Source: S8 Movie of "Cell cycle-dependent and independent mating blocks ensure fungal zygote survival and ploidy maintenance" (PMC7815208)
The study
The authors film Schizosaccharomyces pombe cells mating under nitrogen starvation, in wild type and in mutants of the Mei3-Pat1-Mei2 signalling pathway, and ask what each protein does in the zygote after two gametes fuse.

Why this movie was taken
To follow DNA replication in zygotes with and without Mei3. Top row: wild type (WT). Bottom row: SMS ("simplified meiotic signaling") cells, in which mei2 and pat1 are deleted and the mei3 coding sequence is replaced by that of mei2, so Mei2 is made only after fusion and Mei3 is absent. Columns: DIC, eGFP-Pcn1 (green), mCherry (magenta), overlay. Pcn1 is a replication fork component: it is nuclear and uniform outside S-phase, and forms bright dots during DNA replication. Cytosolic mCherry is expressed in only one of the two gametes, so its entry into the partner marks cell fusion. Wide-field imaging on nitrogen-free agarose pads. Printed clock 00:00 to 20:00 h:min, 121 frames, so about 10 min apart. Scale bar 5 µm. Any arrowheads were added by the authors.

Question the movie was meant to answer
When does DNA replication occur in zygotes, relative to cell fusion and nuclear fusion, and does the timing differ between WT and SMS?

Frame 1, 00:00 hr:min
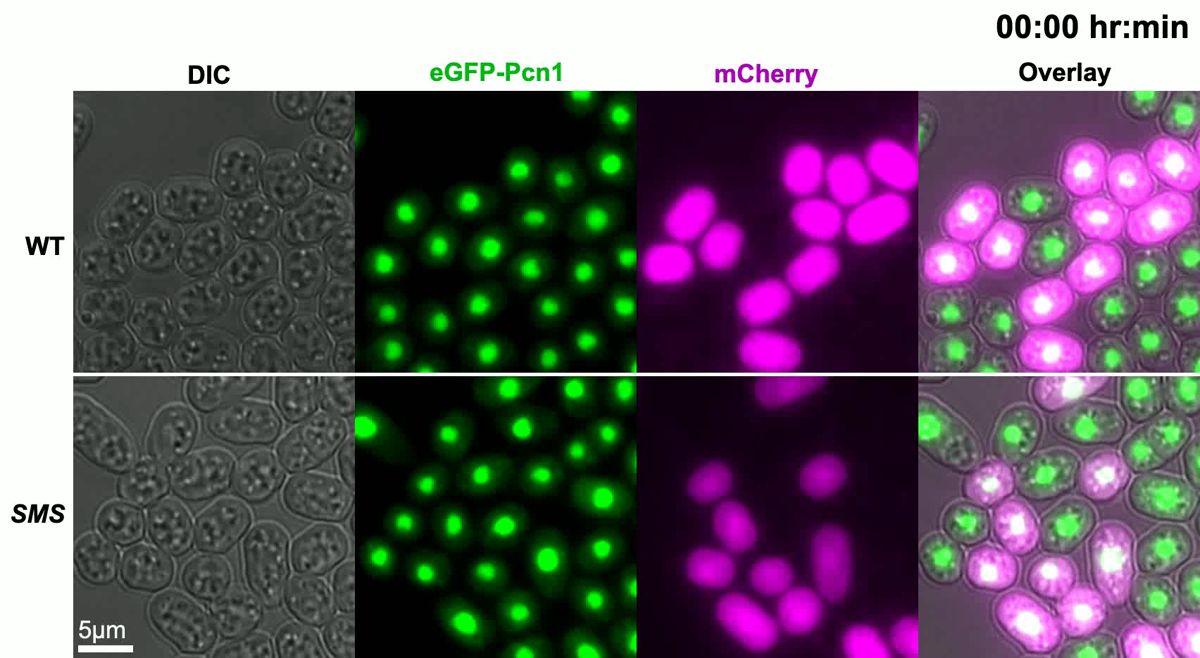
Starved fission yeast cells of two mating types sit side by side here as unfused gametes, none of them visibly replicating DNA. From other work, nitrogen loss stops proliferation and arrests most cells in G1 with unreplicated genomes; partners then exchange pheromones, grow toward each other, dissolve the wall between them and fuse. In the wild-type zygote, factors from both parents jointly switch on mei3; Mei3 inhibits the kinase Pat1, which releases Mei2 to drive meiosis. The genome replicates once, beginning just before the two nuclei fuse in other wild-type imaging (PMC8061692, PMC4359684), and two divisions yield four spores. SMS cells shortcut this pathway: without Pat1 there is nothing to inhibit, and Mei2 itself is made after fusion, so any change in replication timing could point to a role for Mei3 beyond freeing Mei2.

In both strains the cells are short and rounded, as expected after division without growth, and most show one nucleus filled evenly with Pcn1, the PCNA clamp, without replication dots. That fits G1 arrest, though uniform Pcn1 alone cannot separate G1 from G2. Cytosolic mCherry fills some cells and is absent from touching neighbours, so their cytoplasms are still separate. No clear mating projections have formed, so pairing has probably barely begun.

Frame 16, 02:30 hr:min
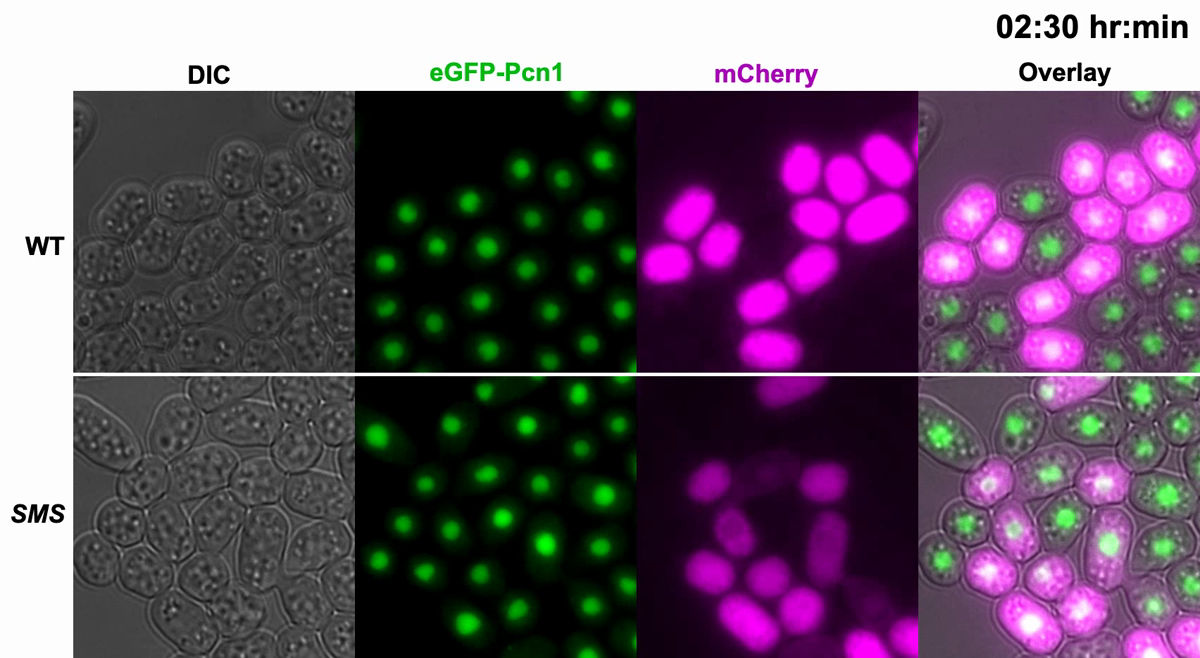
The first SMS pairs have just fused, which starts the clock against which replication will be timed. The partner of the elongated mCherry cell gains mCherry at 02:20 and a gamete at the top of the cluster gains it at 02:30; neither held any one frame earlier. The elongated donor has dimmed, as expected if its cytosol is draining through a newly opened pore. The step up within a single 10-min frame shows that the pore opens abruptly, yet the two halves are still unequal, so mixing is incomplete.

Nuclear Pcn1 remains free of replication dots in these cells, and each partner keeps its own nucleus, so cytoplasmic mixing has not visibly triggered S-phase. In SMS, fusion probably only now allows *mei2* to be expressed.

WT cells still show no mCherry transfer. With so few pairs, this probably reflects asynchronous mating rather than Mei3, which acts after fusion. Pcn1 dims gradually in both strains, probably from bleaching, though protein decline is possible.

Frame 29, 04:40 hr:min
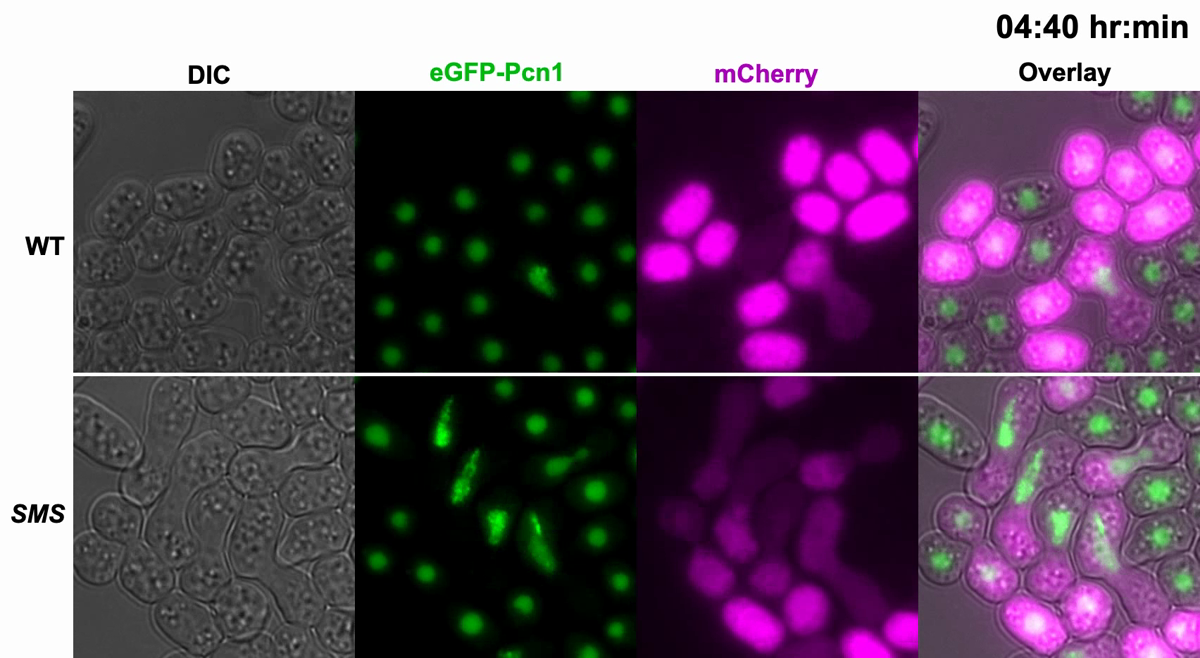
Zygotes in both strains have now entered premeiotic S-phase, but SMS zygotes take longer after fusion. In the one WT zygote here, mCherry reaches the partner at 03:30; at 04:00 both still-separate nuclei turn patchy with Pcn1, presumably clamps loading at replication forks, and by 04:30 they have merged. Replication therefore starts about 30 min after mixing and precedes karyogamy, as in other wild-type imaging (PMC8061692).

The earliest SMS pair, the elongated one, mixed at 02:20. Its nuclei joined as a smooth dumbbell from 02:50, dots appeared at 03:20 while they were still a dumbbell, and one nucleus had formed by 03:30: 60 min after mixing. Three others mixed at 02:30–02:50 and show dots only at 04:00–04:20, in merged or merging nuclei, about 90 min later; the uppermost fused nucleus was still smooth at 04:00. A pair that mixed at 03:20 is still smooth at 04:40. Freshly made Mei2 probably takes time to drive S-phase, while Mei3 may speed G1 exit by another route, though one WT zygote is thin evidence.

Unmated neighbours keep uniform Pcn1, tying replication to fusion. The earliest SMS nucleus is mostly smooth again, apparently finishing S-phase. Nuclei are stretched after merging, perhaps by microtubule-based pulling.

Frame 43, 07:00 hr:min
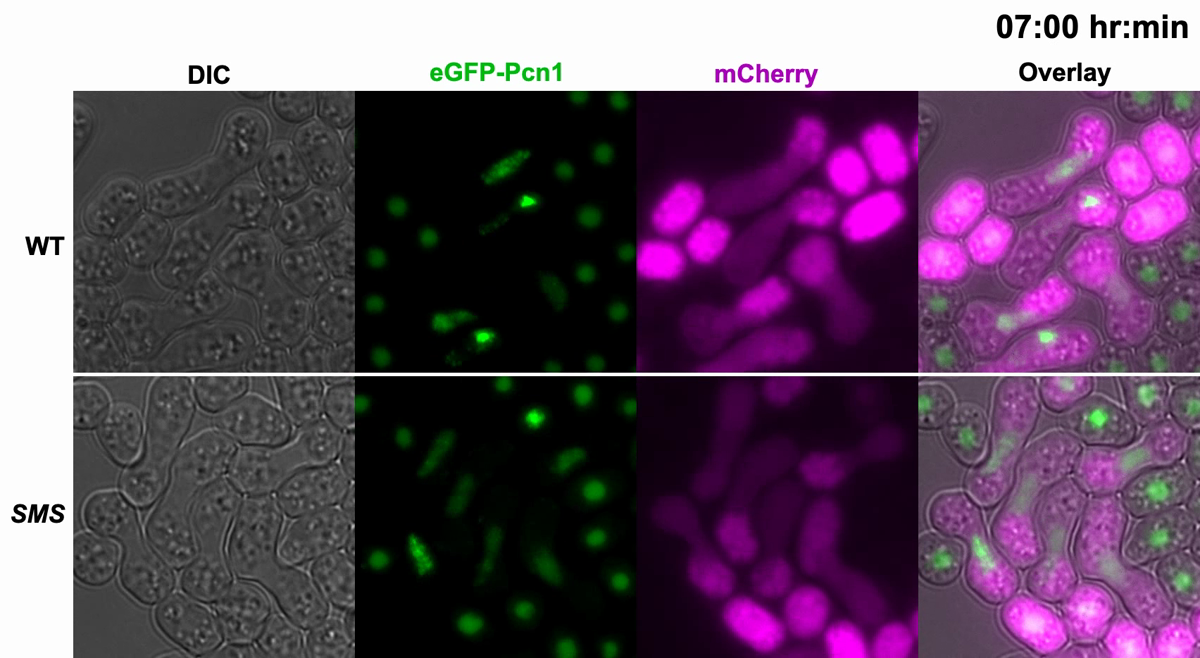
WT mating has caught up: four more zygotes form, and they strengthen the case that replication starts just before or during nuclear fusion. In the central pair, mCherry enters the partner at 04:40–04:50, both still-separate nuclei turn bright and dotted at 05:30, and they have merged by 05:50. In the uppermost pair mCherry enters at 05:40, the nuclei touch while still smooth at 06:00, and dots fill them at 06:10. A lower pair mixes at 05:50, has two dotted, separate nuclei at 06:30 and joins them by 06:50. WT thus needs 30–50 min from mixing to dots.

Two late SMS zygotes take longer. One mixed at 03:20 and shows dots around 05:10; the other mixed at 04:40, held its nuclei as a smooth dumbbell from 05:20 to 06:00, and shows dots at 06:10. That is 90–110 min.

Premeiotic S-phase is a single, finite round lasting roughly 1.5–2 h in both strains: the first WT zygote is smooth by 05:40 and most SMS zygotes by 07:00. So SMS seems mainly delayed in starting S-phase, not slower through it.

Two WT nuclei now concentrate Pcn1 at one end, as did an SMS nucleus at 06:40; in other meiotic cells this last site is the rDNA (PMC4359684). The long nuclei in both strains fit microtubule-driven horsetail stretching. One mCherry-negative SMS cell brightens from 06:40 without any sign of fusion.

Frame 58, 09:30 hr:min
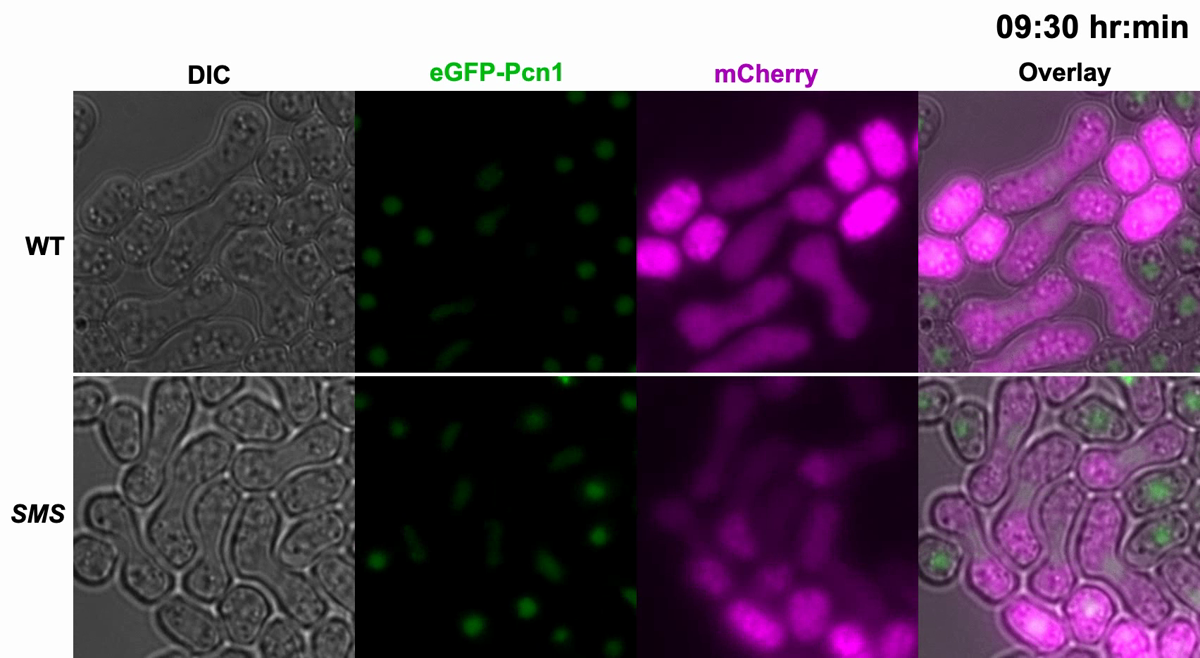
The visible WT zygotes finish premeiotic S-phase, pass through meiotic prophase, and the first enters meiosis I. The Pcn1 patches at one end of two WT nuclei are gone by 07:20; the uppermost and lower nuclei show the same single bright end just before turning smooth, by 08:00 and 08:30, which fits rDNA replicating last (PMC4359684). The bulk of the uppermost nucleus lies toward one end of the zygote at 07:30 and the other at 07:40, while dots persist, strengthening the case for horsetail movement, which in other work helps homologues pair.

The first WT nucleus stretches at 09:00 and from 09:10 is two faint Pcn1 bodies at opposite ends, steady for several frames: meiosis I, about 5 h 40 min after fusion. At the same moment its two halves, unequal in mCherry until then, even out. The nucleus lying in the neck probably plugged the passage until it divided.

The late SMS zygote still has dots at 08:00 but is smooth by 08:20, so replication completes without Mei3. Another dotted SMS nucleus enters view at the upper edge by 08:20, in a zygote whose partner gained mCherry at 06:30. The mCherry-negative SMS cell stays patchy to 09:00 and shows one bright end at 09:20: an S-phase-like sequence in an apparently unfused cell.

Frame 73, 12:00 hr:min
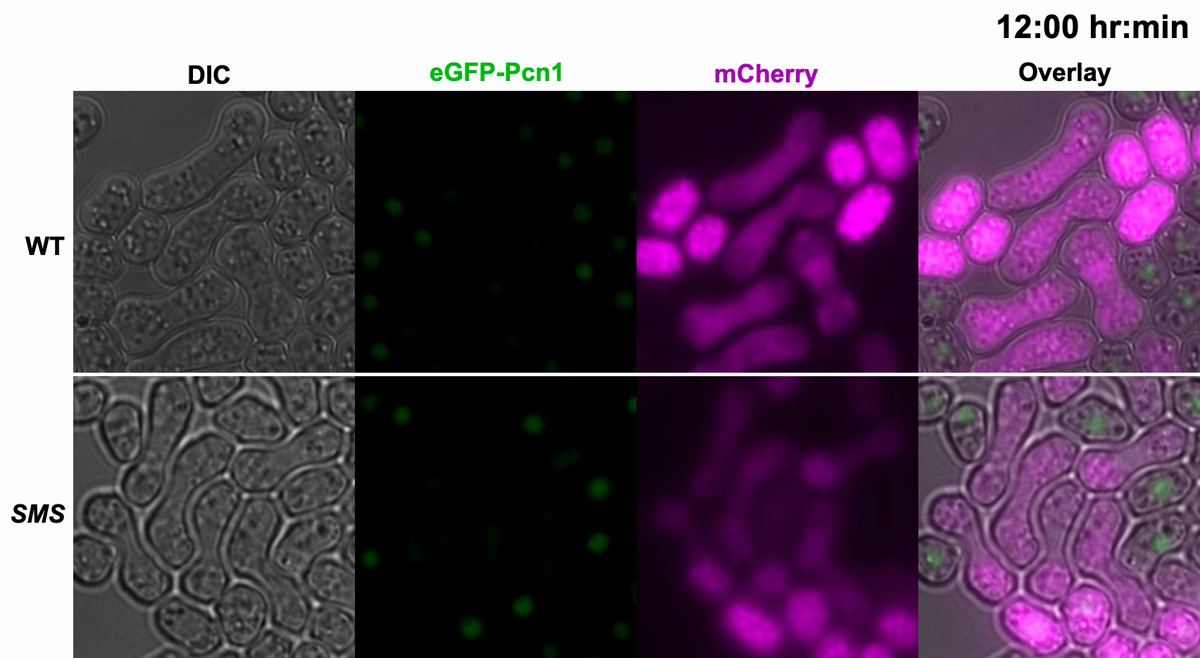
Zygotes of both strains now go through the meiotic divisions, WT well ahead of SMS relative to fusion. In the first WT zygote the two bodies left by meiosis I lose their Pcn1 at 10:00–10:20, then four smaller bodies appear, two in each half, by 11:00: meiosis II. The brief loss fits the nuclear barrier opening at anaphase II, when nuclear proteins diffuse out and then return (PMC7712896). The central WT nucleus divides at 11:00, the uppermost at 11:30 and the lower around 11:50, all roughly 6 h after fusion.

In SMS, the elongated zygote divides at 09:50 and the uppermost at 10:40, 7.5–8 h after fusion, and a third at 11:40, over 9 h after. Others still hold one faint, stretched nucleus at 12:00. Mei3 is therefore not needed for meiosis I, but the delay has grown since S-phase began. Unmated neighbours keep a discrete nuclear signal, so zygotic Pcn1 falls by more than bleaching.

Division again mixes the cytoplasms: mCherry in the central WT zygote evens out within 10 min of the split, and the third SMS zygote follows at 11:50–12:10.

From about 11:10 the first WT zygote has dimmer, rounded ends and a brighter neck, probably forespores forming around the new nuclei with leftover cytoplasm between them.

No new S-phase appears in marked zygotes, and the bright mCherry-negative SMS nucleus is now smooth.

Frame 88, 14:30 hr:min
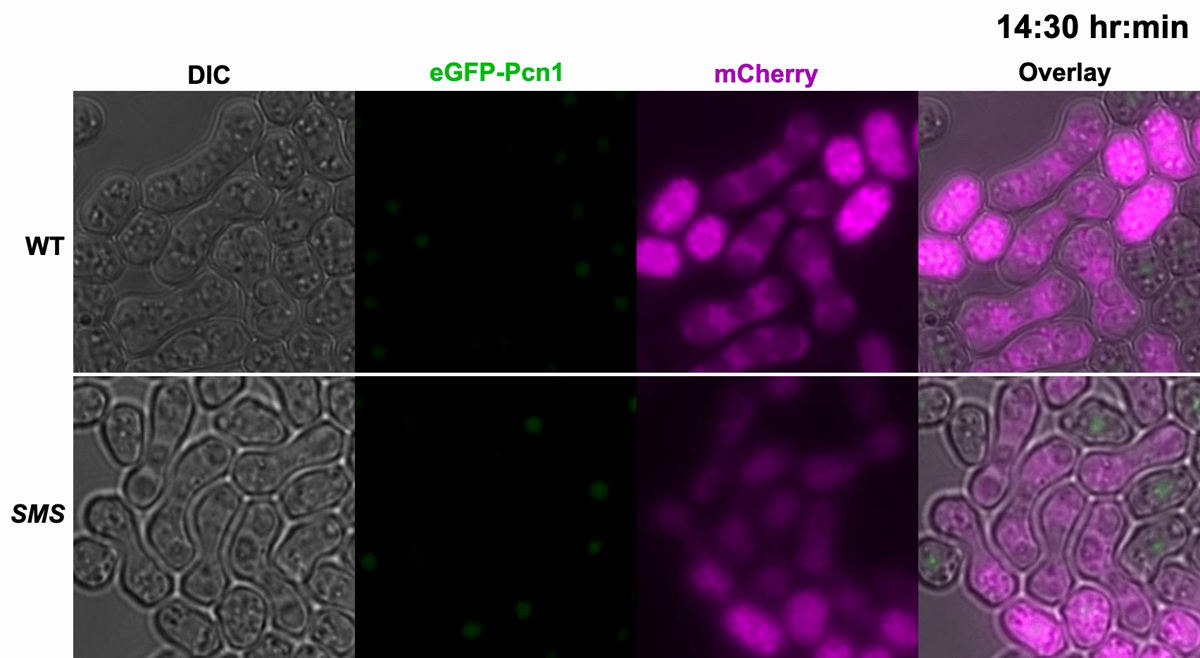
Zygotes of both strains are now partitioning their cytoplasm, most likely as forespore membranes and then spore walls enclose the meiotic nuclei. In WT, rounded areas dimmer than the cytoplasm between them appear in mCherry: in the central and uppermost zygotes by 12:50, and in the lower ones by 14:10. The first WT zygote shows rounded outlines in DIC at both ends.

SMS zygotes follow. Two more nuclei divide at 12:20 and around 12:50, and in both zygotes the unequal halves then even out in mCherry. Round, spore-like bodies stand out in the elongated SMS zygote by 13:10, and mCherry becomes blocky in its neighbours from about 13:20. Mei3 is therefore dispensable for reaching apparent sporulation. The SMS delay persists: nearly 11 h separate fusion from partitioning in early pairs, against roughly 7–8 h in WT. The latest SMS zygote, fused at 04:40, still holds one faint nucleus in its neck and two unequal halves at 14:30. Spore number and ploidy cannot be judged here.

Marked zygotes show no second S-phase. A second mCherry-negative SMS cell, next to the elongated zygote, doubles its nuclear Pcn1 at 13:50, with patches at 14:00–14:20. It shows no sign of fusion, so either replication or Pcn1 clustering can occur outside a marked zygote.

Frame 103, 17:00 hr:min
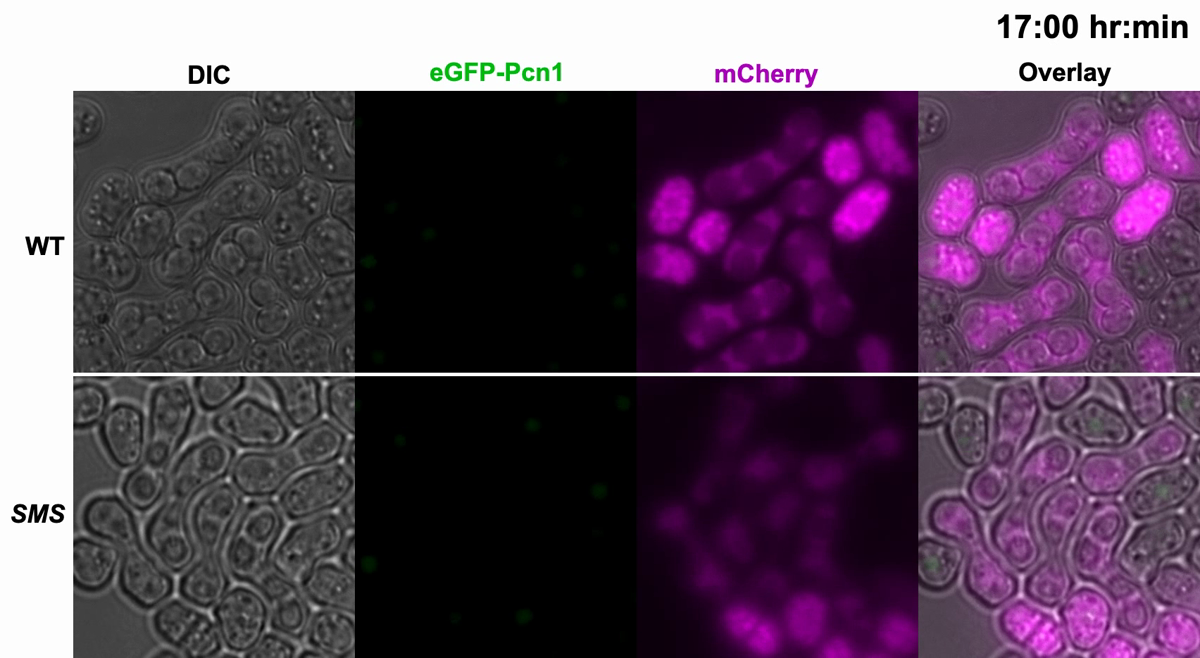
Spores now mature inside zygotes of both strains. In WT, round, sharply outlined bodies become distinct in DIC over this interval. By 17:00 several lie in a row along the uppermost zygote and others fill the central and lower ones, probably because a refractile spore wall is being laid down around each forespore. WT mCherry is dimmer in these bodies and brighter between them, as expected for leftover ascus cytoplasm.

Most SMS zygotes also hold rounder, better-defined spore-like bodies. The latest one lags: its faint nucleus leaves the neck around 15:10 and its halves even out in mCherry by 15:30, so it probably reaches meiosis I only some 10.5 h after fusion. Focus and out-of-plane spores prevent a reliable count, so normal ploidy or viability cannot be inferred.

No zygote shows new Pcn1 dots, consistent with a single premeiotic S-phase. Some unmated cells do change: the second mCherry-negative SMS cell stays patchy until 15:50 and then loses its nuclear Pcn1 while its neighbour keeps it, and two unmated WT mCherry cells flare from 15:30 and 16:40 as their mCherry turns granular. Late replication or failing starved cells could explain this. At the lower edge of the SMS cluster, an unmated mCherry cell forms a septum, clear by 17:00, so some unmated cells still divide.

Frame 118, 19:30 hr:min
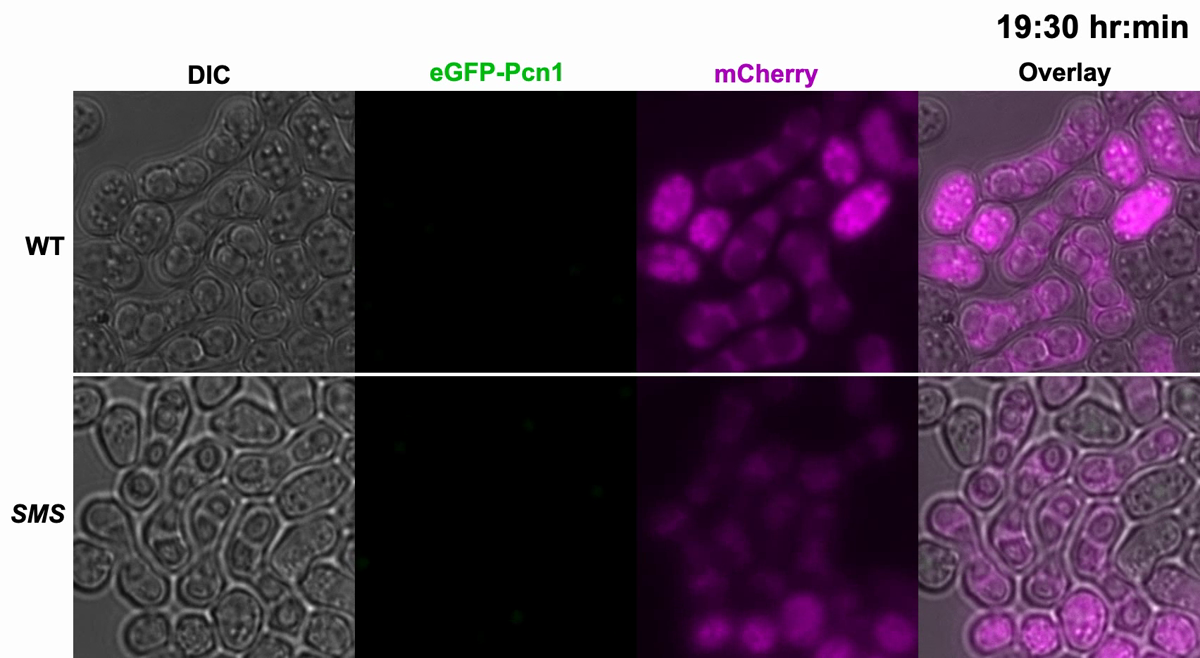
Sporulation appears essentially complete, and zygotes of both strains now hold their spores without visible release. In WT, round bodies keep their outlines and near-constant positions inside the uppermost, central and lower zygotes, with residual mCherry around them. The ascus walls still look intact; from other work, glucanases later digest this wall to free the spores (PMC3846778). SMS zygotes also retain spore-like bodies, and even the latest one now shows rounded outlines. Their briefly crisper appearance at 18:50–19:00 comes from focus rather than maturation.

Nuclear Pcn1 falls almost to background even in unmated cells, so this late absence says little about the cell cycle. An unmated WT mCherry cell at the field's edge flares again, with a compact bright Pcn1 spot from 18:20 to 18:50 that is gone by 19:10. It moves within the cell and never fills a nucleus with dots, so it looks more like Pcn1 clustering in an ageing starved cell than a normal S-phase.

The septated SMS cell at the lower edge of the cluster completes its division: its two halves round up and part between 18:40 and 19:00. A few starved, unmated cells thus still finish cell division many hours after nitrogen loss.

